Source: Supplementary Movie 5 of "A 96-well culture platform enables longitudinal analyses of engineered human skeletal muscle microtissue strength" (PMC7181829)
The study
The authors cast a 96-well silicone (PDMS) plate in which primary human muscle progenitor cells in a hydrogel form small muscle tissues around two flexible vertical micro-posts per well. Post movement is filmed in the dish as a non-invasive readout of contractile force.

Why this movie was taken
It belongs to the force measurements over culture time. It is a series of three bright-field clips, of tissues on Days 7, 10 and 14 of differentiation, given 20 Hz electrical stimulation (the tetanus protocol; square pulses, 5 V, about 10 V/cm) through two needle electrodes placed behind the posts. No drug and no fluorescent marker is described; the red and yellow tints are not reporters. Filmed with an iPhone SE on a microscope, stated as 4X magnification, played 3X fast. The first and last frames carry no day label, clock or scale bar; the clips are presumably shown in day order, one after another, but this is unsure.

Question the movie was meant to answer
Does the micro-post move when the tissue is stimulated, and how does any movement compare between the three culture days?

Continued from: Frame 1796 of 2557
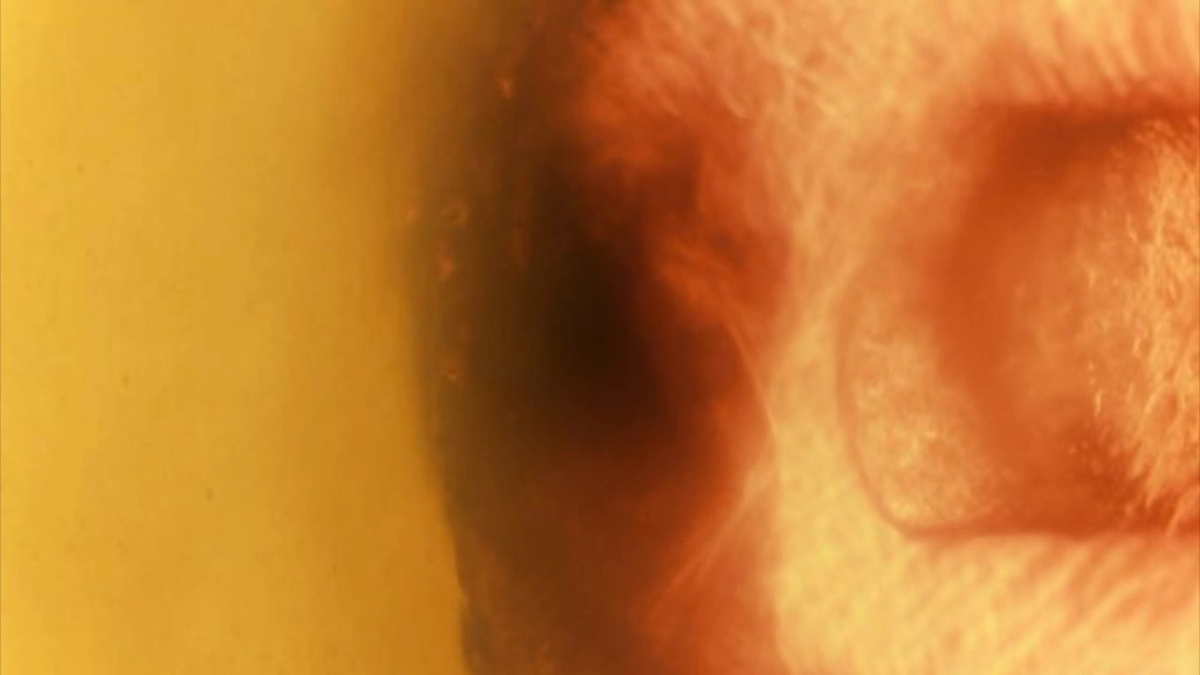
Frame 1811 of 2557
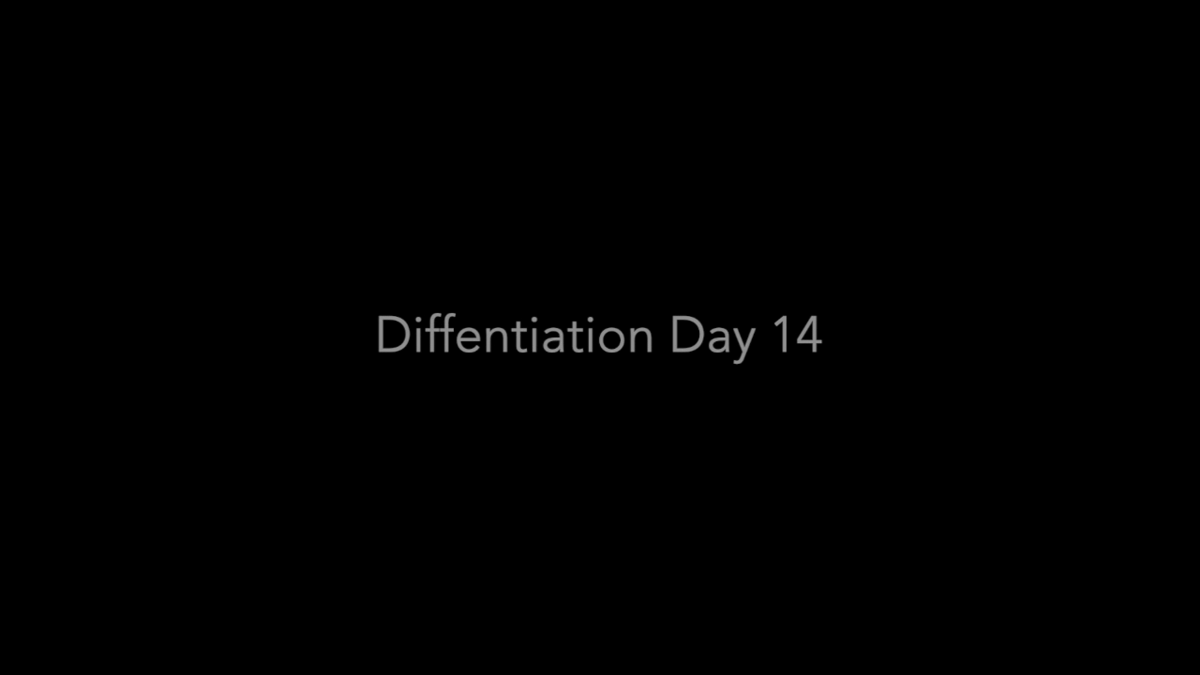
The Day 10 muscle's record ends with its post at rest, and a title now introduces Day 14 of differentiation, so no contraction can be judged here. Day 10 closes with five visible, sustained and reversible pulls, about five to seven times larger than the matching pulls on Day 7 and fading less from first to last.

The four days between these clips passed unseen. In similar human muscle cultures, myotubes go on maturing and tetanic force keeps rising over weeks (PMC4337710), which would bend the post further. However, force can also plateau, or fall if myotubes tear or detach. Stronger passive compaction could also start the post closer to its partner, so the informative measure on Day 14 is travel from its own resting position. Even a larger excursion would need similar post geometry and magnification before it could be read as greater force.

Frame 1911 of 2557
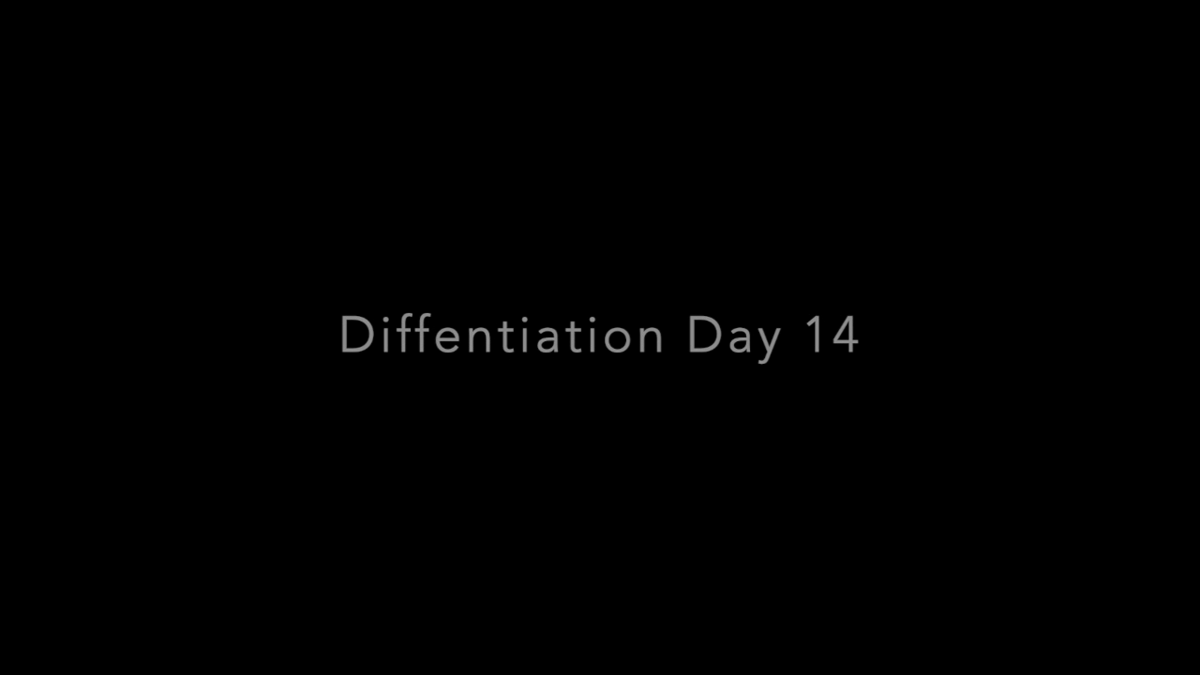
The Day 14 muscle is still out of view, with only its title shown throughout, so its contraction cannot be judged and the Day 7 to Day 10 comparison stands unchanged.

When it appears, the shape of each pull will matter as well as its size. More sarcomeres working in parallel and larger calcium release would increase the travel. Speed need not follow: in other human engineered muscles, force rises over four weeks while the rise and relaxation times of the twitch stay unchanged (PMC4337710). A bigger pull with the same time course would therefore fit maturation, whereas a larger but slowly released pull would suggest that force has grown ahead of calcium clearance. These speeds can be compared between clips if all were accelerated equally, although the pulse times are not marked. It is also unknown whether the same tissue is followed at each age, so a difference on Day 14 could partly reflect variation between wells.

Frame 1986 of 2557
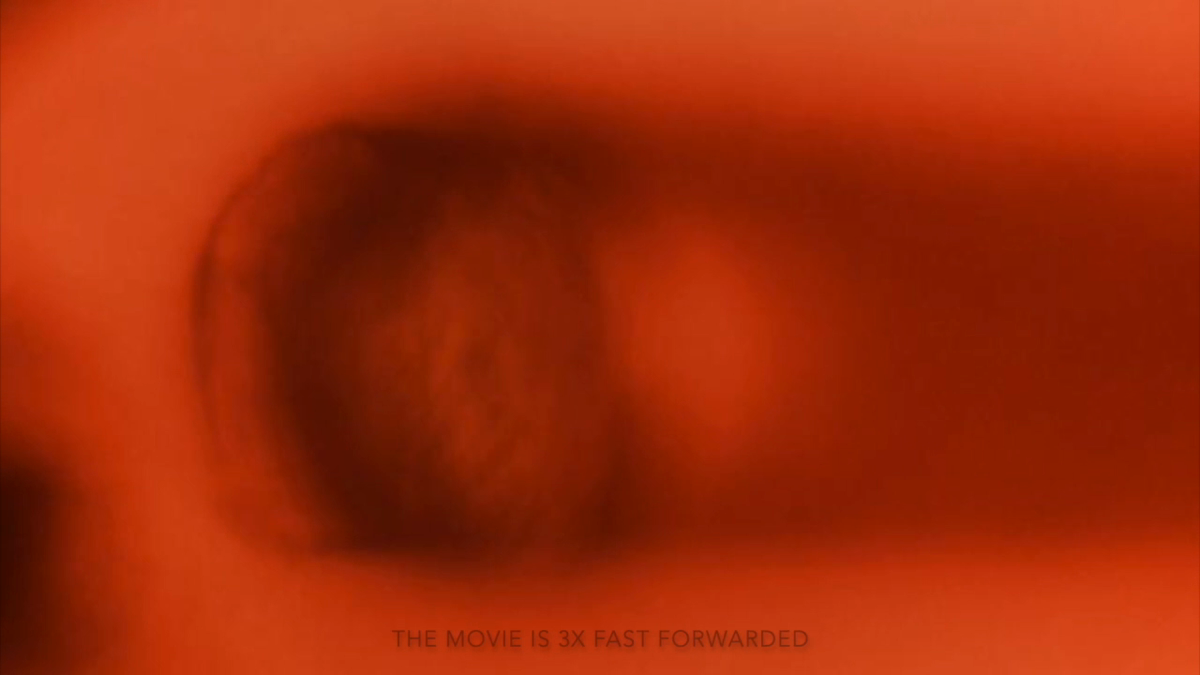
The Day 14 muscle first rests, then begins a strong pull just before the interval ends. The post's thin outer rim holds one position until about frame 1976, then moves toward the presumed partner post; within ten frames the post is displaced by more than 3 percent of its width. The dark band and grainy face behind the rim move the same way, so the whole visible end of the post is bending. The separate dark body beyond the rounded end does not follow, so a moved dish or camera is unlikely.

If this is the start of an evoked contraction, many myotubes have been depolarised together, and calcium release has let myosin load the post quickly.

On this layout, the dark straight-sided band running inward from the post is probably the muscle itself, and the pale patch beside the post is probably the gap where its two arms part around the anchor. The pull is still rising and no relaxation has been seen, so its full strength cannot yet be ranked against Day 10.

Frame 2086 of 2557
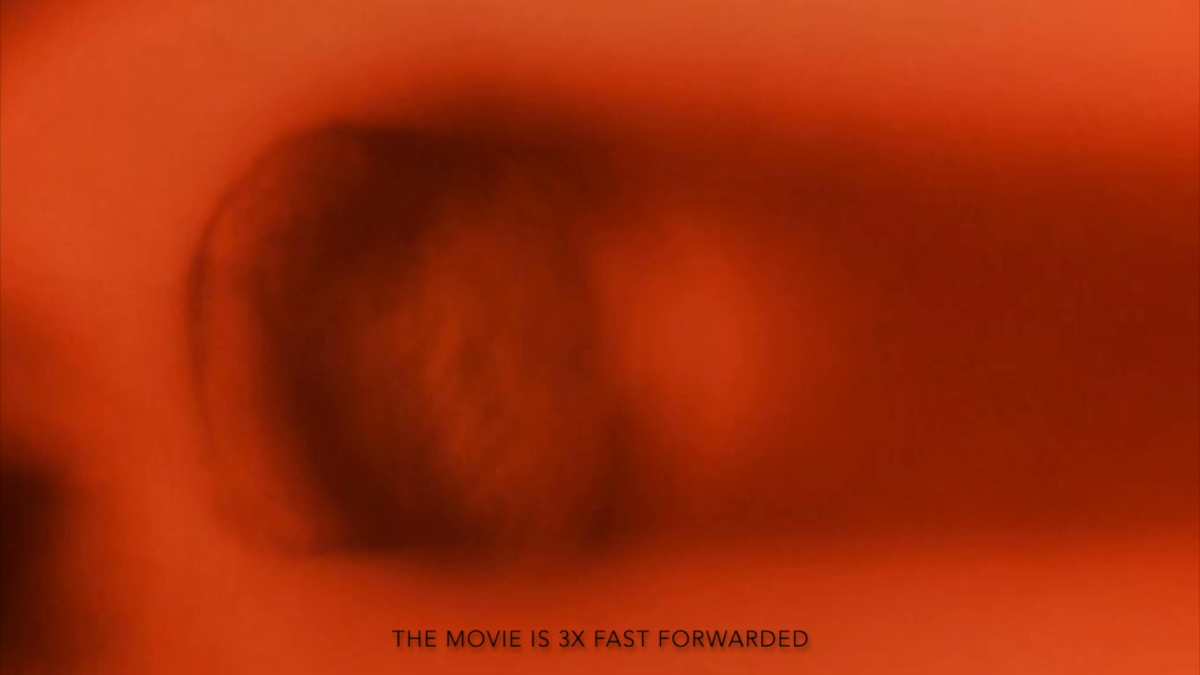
The Day 14 muscle completes its first pull, relaxes, and is already into a second as the interval ends. The post climbs from its early displacement to a peak near frame 2016 of about 5.1 percent of its width, then returns to rest by about frame 2075. Rim, dark band and grainy face move together, and the pale patch beside the post widens and brightens, perhaps as the arms of tissue around it thin or shift. The separate dark body behind the rounded end stays nearly put.

The slow climb before release fits the fused force expected at 20 Hz, as calcium stays raised and slack in the tissue is taken up. The near-complete return suggests that calcium is cleared and the post's elasticity re-extends the myotubes, without lasting contracture.

Relative to post width, this first pull is about a quarter larger than the first on Day 10, so bending has grown again, though more modestly than between Days 7 and 10. Different focus, one tissue per age and an unknown tissue height keep this from being a direct measure of force. The second pull starts near frame 2081 and is already nearly half developed.

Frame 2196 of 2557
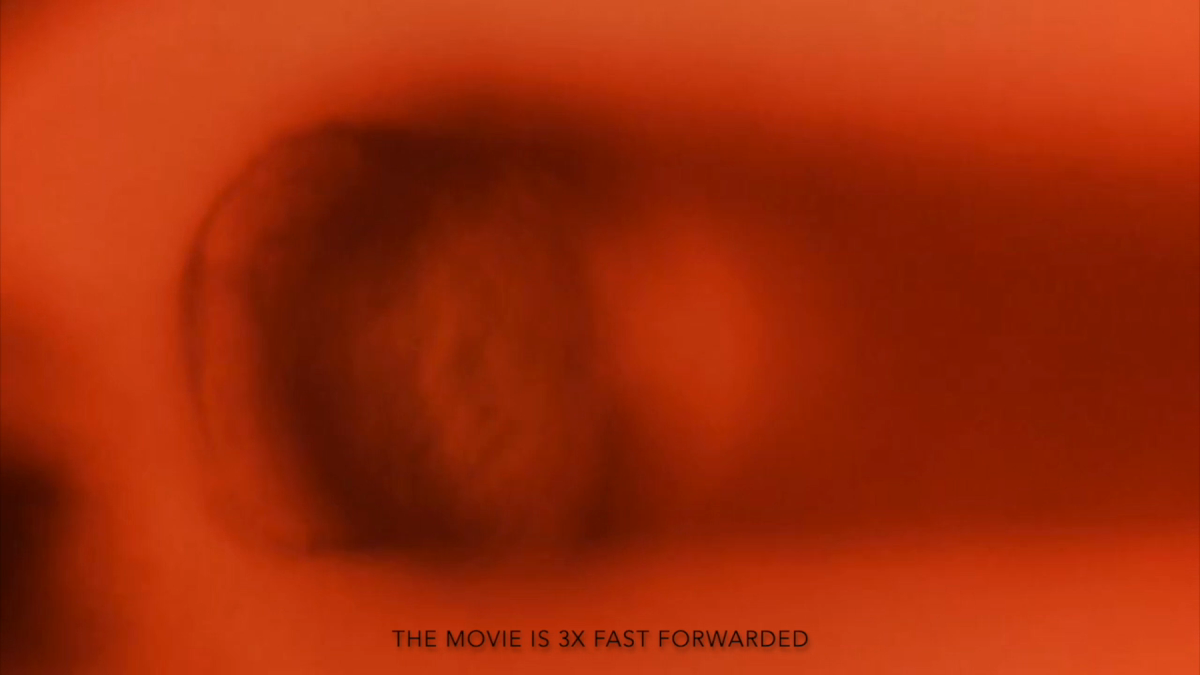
The Day 14 muscle completes a second pull and relaxation, so its response is repeatable, and it starts a third as the interval ends. The post climbs to about 4.9 percent of its width near frame 2126, passes part-way back, then settles close to rest before moving again just after frame 2191. The separate dark body beyond the rounded end does not follow, which again points to local loading of the post.

The prolonged displacement fits calcium staying raised through a pulse train, with myosin cycling until the pulses stop. The part-way position is relaxation, as calcium is taken up and the post re-extends the myotubes.

Near-complete recovery after a second contraction argues against tearing or gross slippage at the anchor. The second pull is slightly smaller than the first, a hint of the same gradual loss seen on the earlier days. Even so, it remains larger than any Day 10 pull relative to post width, so soft focus does not hide the gain in bending.

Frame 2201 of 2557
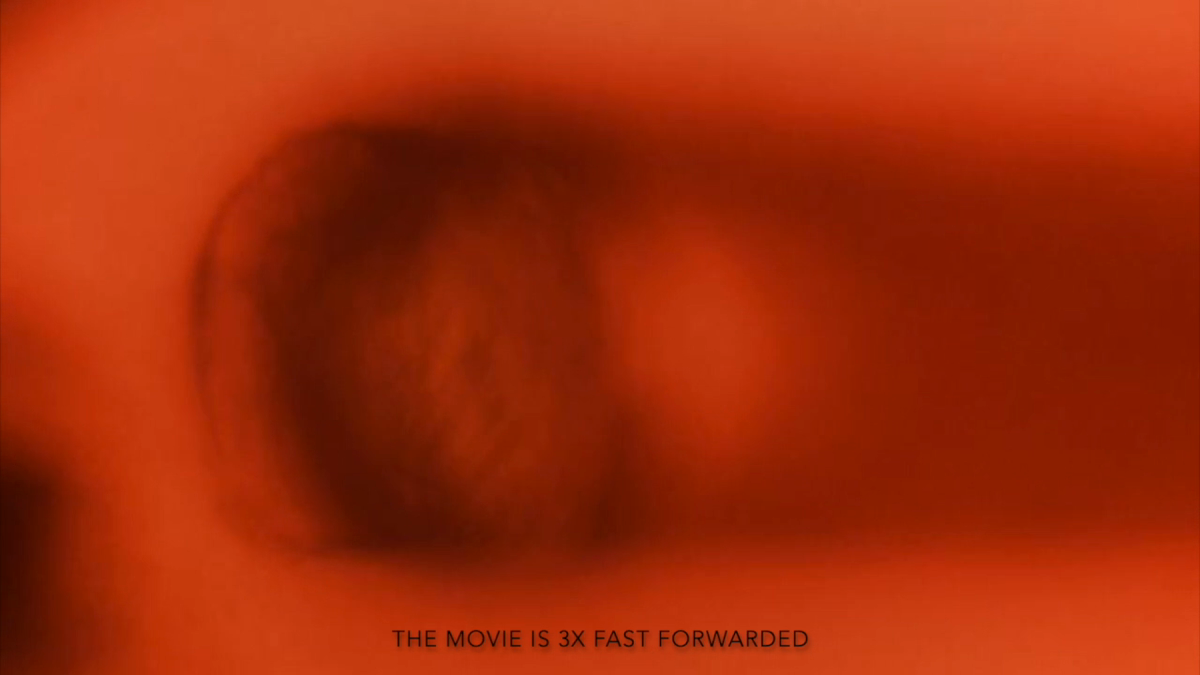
The Day 14 muscle's third pull, begun just before this interval, now loads the post rapidly. In five frames the post goes from about one fifth to about two thirds of its eventual sort of travel on the earlier pulls, with the rim narrowing its distance to the partner post. The dark band and grainy face behind the rim move with it by a similar amount, while the separate dark body beyond the rounded end stays nearly put, so this is again the post bending locally.

The quick start fits near-synchronous activation. A field pulse can depolarise many myotubes at once, and calcium release then lets myosin pull throughout the tissue before much calcium is cleared.

A prompt new pull after near-complete recovery shows that the muscle remains excitable. Peak travel and hold are still unseen, so it cannot yet be said whether the small drop between the first two pulls continues. The early rise is about as steep, for its size, as on Day 10, so the larger pull is not obviously slower to build.

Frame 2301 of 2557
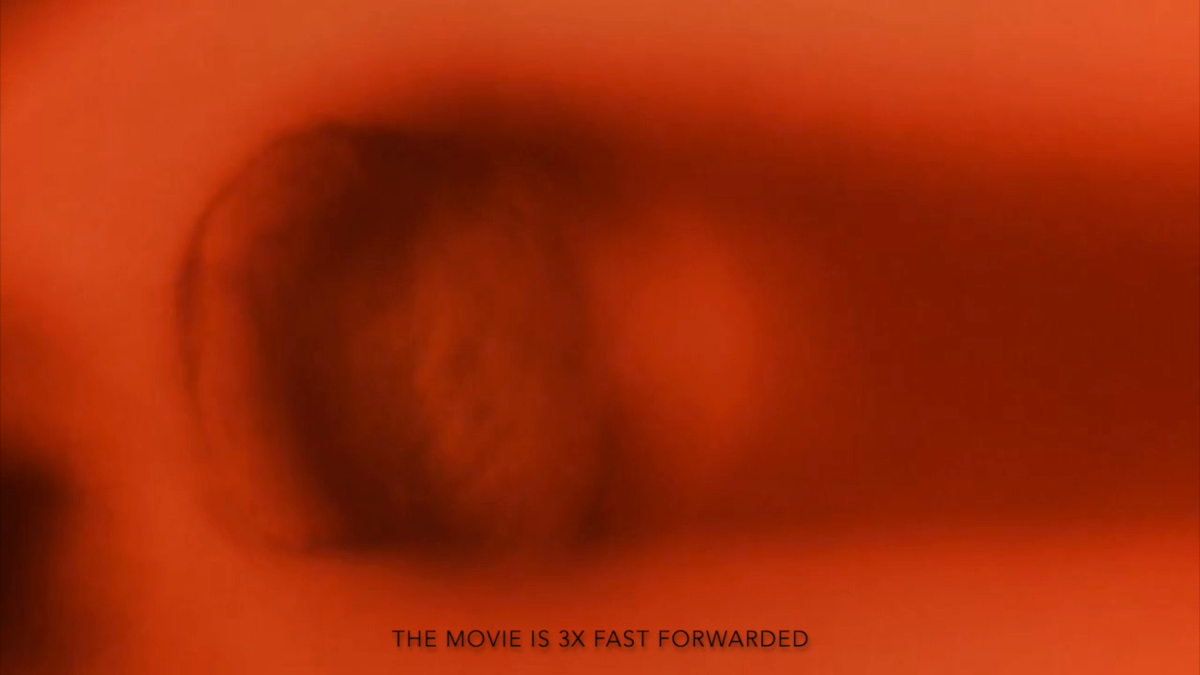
The Day 14 muscle completes its third pull and relaxes again. The post climbs on to a peak near frame 2231 of about 4.6 percent of its width, is half relaxed near frame 2251, and is back close to rest well before the interval ends, while the separate dark body beyond the rounded end stays nearly fixed.

About two thirds of this pull developed in the first ten frames, and the rest was added more slowly. A fast start with a slower top-up fits tetanic summation: the first pulses raise calcium sharply, and later pulses add force as myosin takes up slack in the tissue's elastic elements. The return is slower than the onset, as would be expected if calcium uptake, cross-bridge detachment and tissue viscosity limit relaxation.

The three pulls are reversible but not equal: travel has fallen from about 5.1 to 4.9 to 4.6 percent. This fits mild fatigue from train to train, though a weakening field or slight yielding at the anchor could also reduce it. All three still exceed the matching Day 10 pulls.

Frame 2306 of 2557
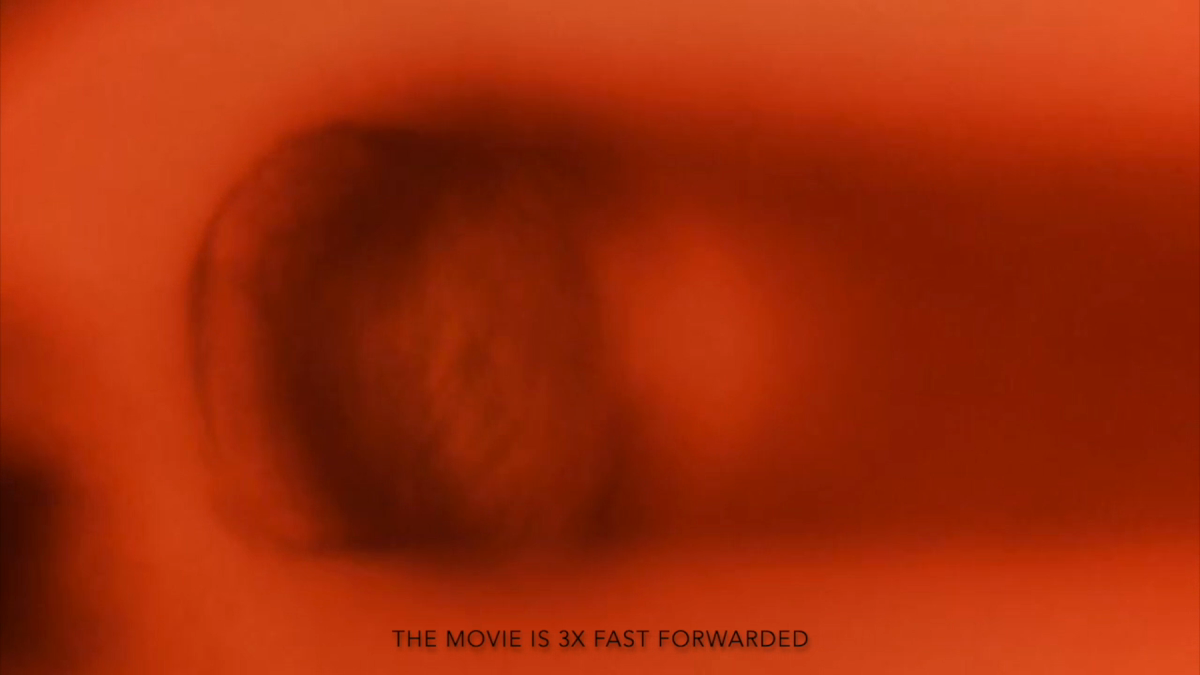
The Day 14 muscle begins a fourth pull, loading the post again within five frames of rest. The thin rim at the rounded end shifts toward the presumed partner post, and the pale patch moves the same way, with its shift already evident partway through the interval. The grain and far edge of the dark band move less, and the separate dark body stays put, so this is again local bending rather than a moved dish.

At an ordinary video rate and 3X playback, five frames would span roughly half a second of real time, long enough for several pulses at 20 Hz. The visible shift is therefore probably already summed force from repeated calcium release, not a single twitch.

This repeated rapid onset shows that the myotubes remain excitable and can still load the post after three contractions. Peak travel and release are not yet seen, so neither fatigue nor strength relative to Day 10 can be judged from this pull.

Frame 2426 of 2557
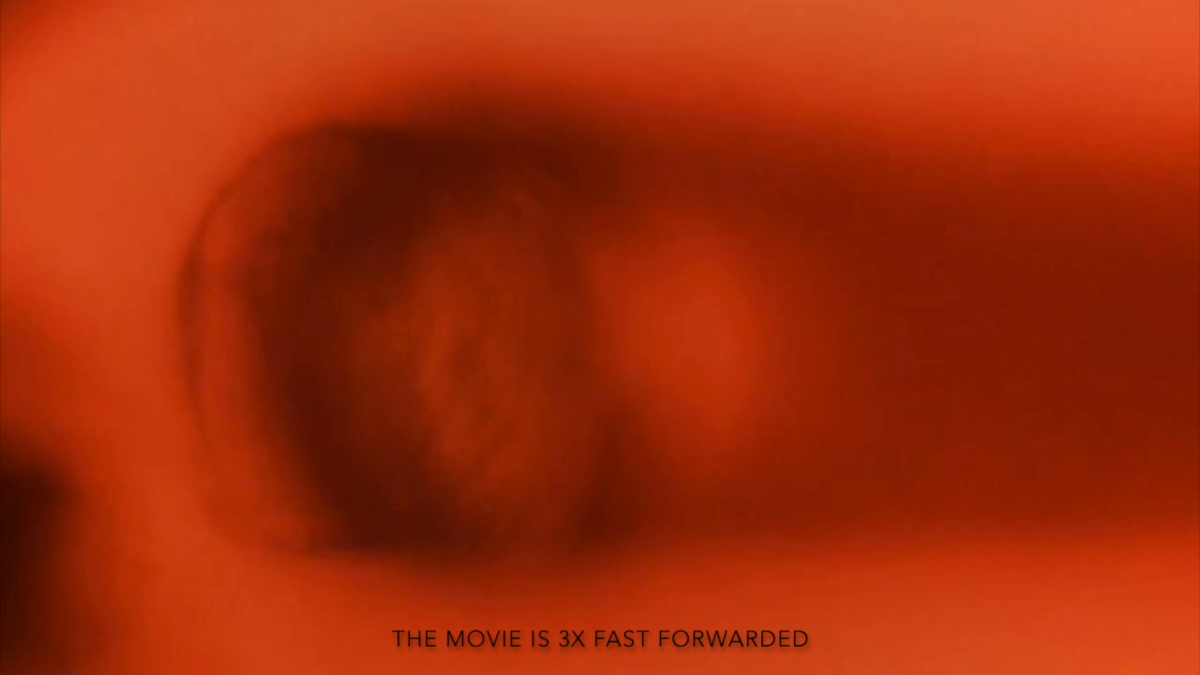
The Day 14 muscle holds its fourth pull, then relaxes and rests, and a fifth is just starting as the interval ends. The post climbs to about 4.3 percent of its width near frame 2341, is half relaxed by about frame 2356, and is close to baseline well before its next movement, while the separate dark body stays nearly fixed. The slow climb before release fits a fused contraction maintained by repeated calcium release. The return passes through intermediate positions over some 20 frames, slower than the onset, and probably reflects calcium reuptake, cross-bridge detachment and the post's elastic recoil.

The first four pulls began about 105 to 110 frames apart, as expected if timed by the stimulator rather than by spontaneous firing. The next begins about 120 frames after the fourth, visible only as a slight shift so far.

Travel has now fallen at each step, from about 5.1 percent in the first pull to 4.3 in the fourth. The muscle stays excitable and recovers its length, but it yields a little less each time, which fits mild fatigue more than contracture or tearing.

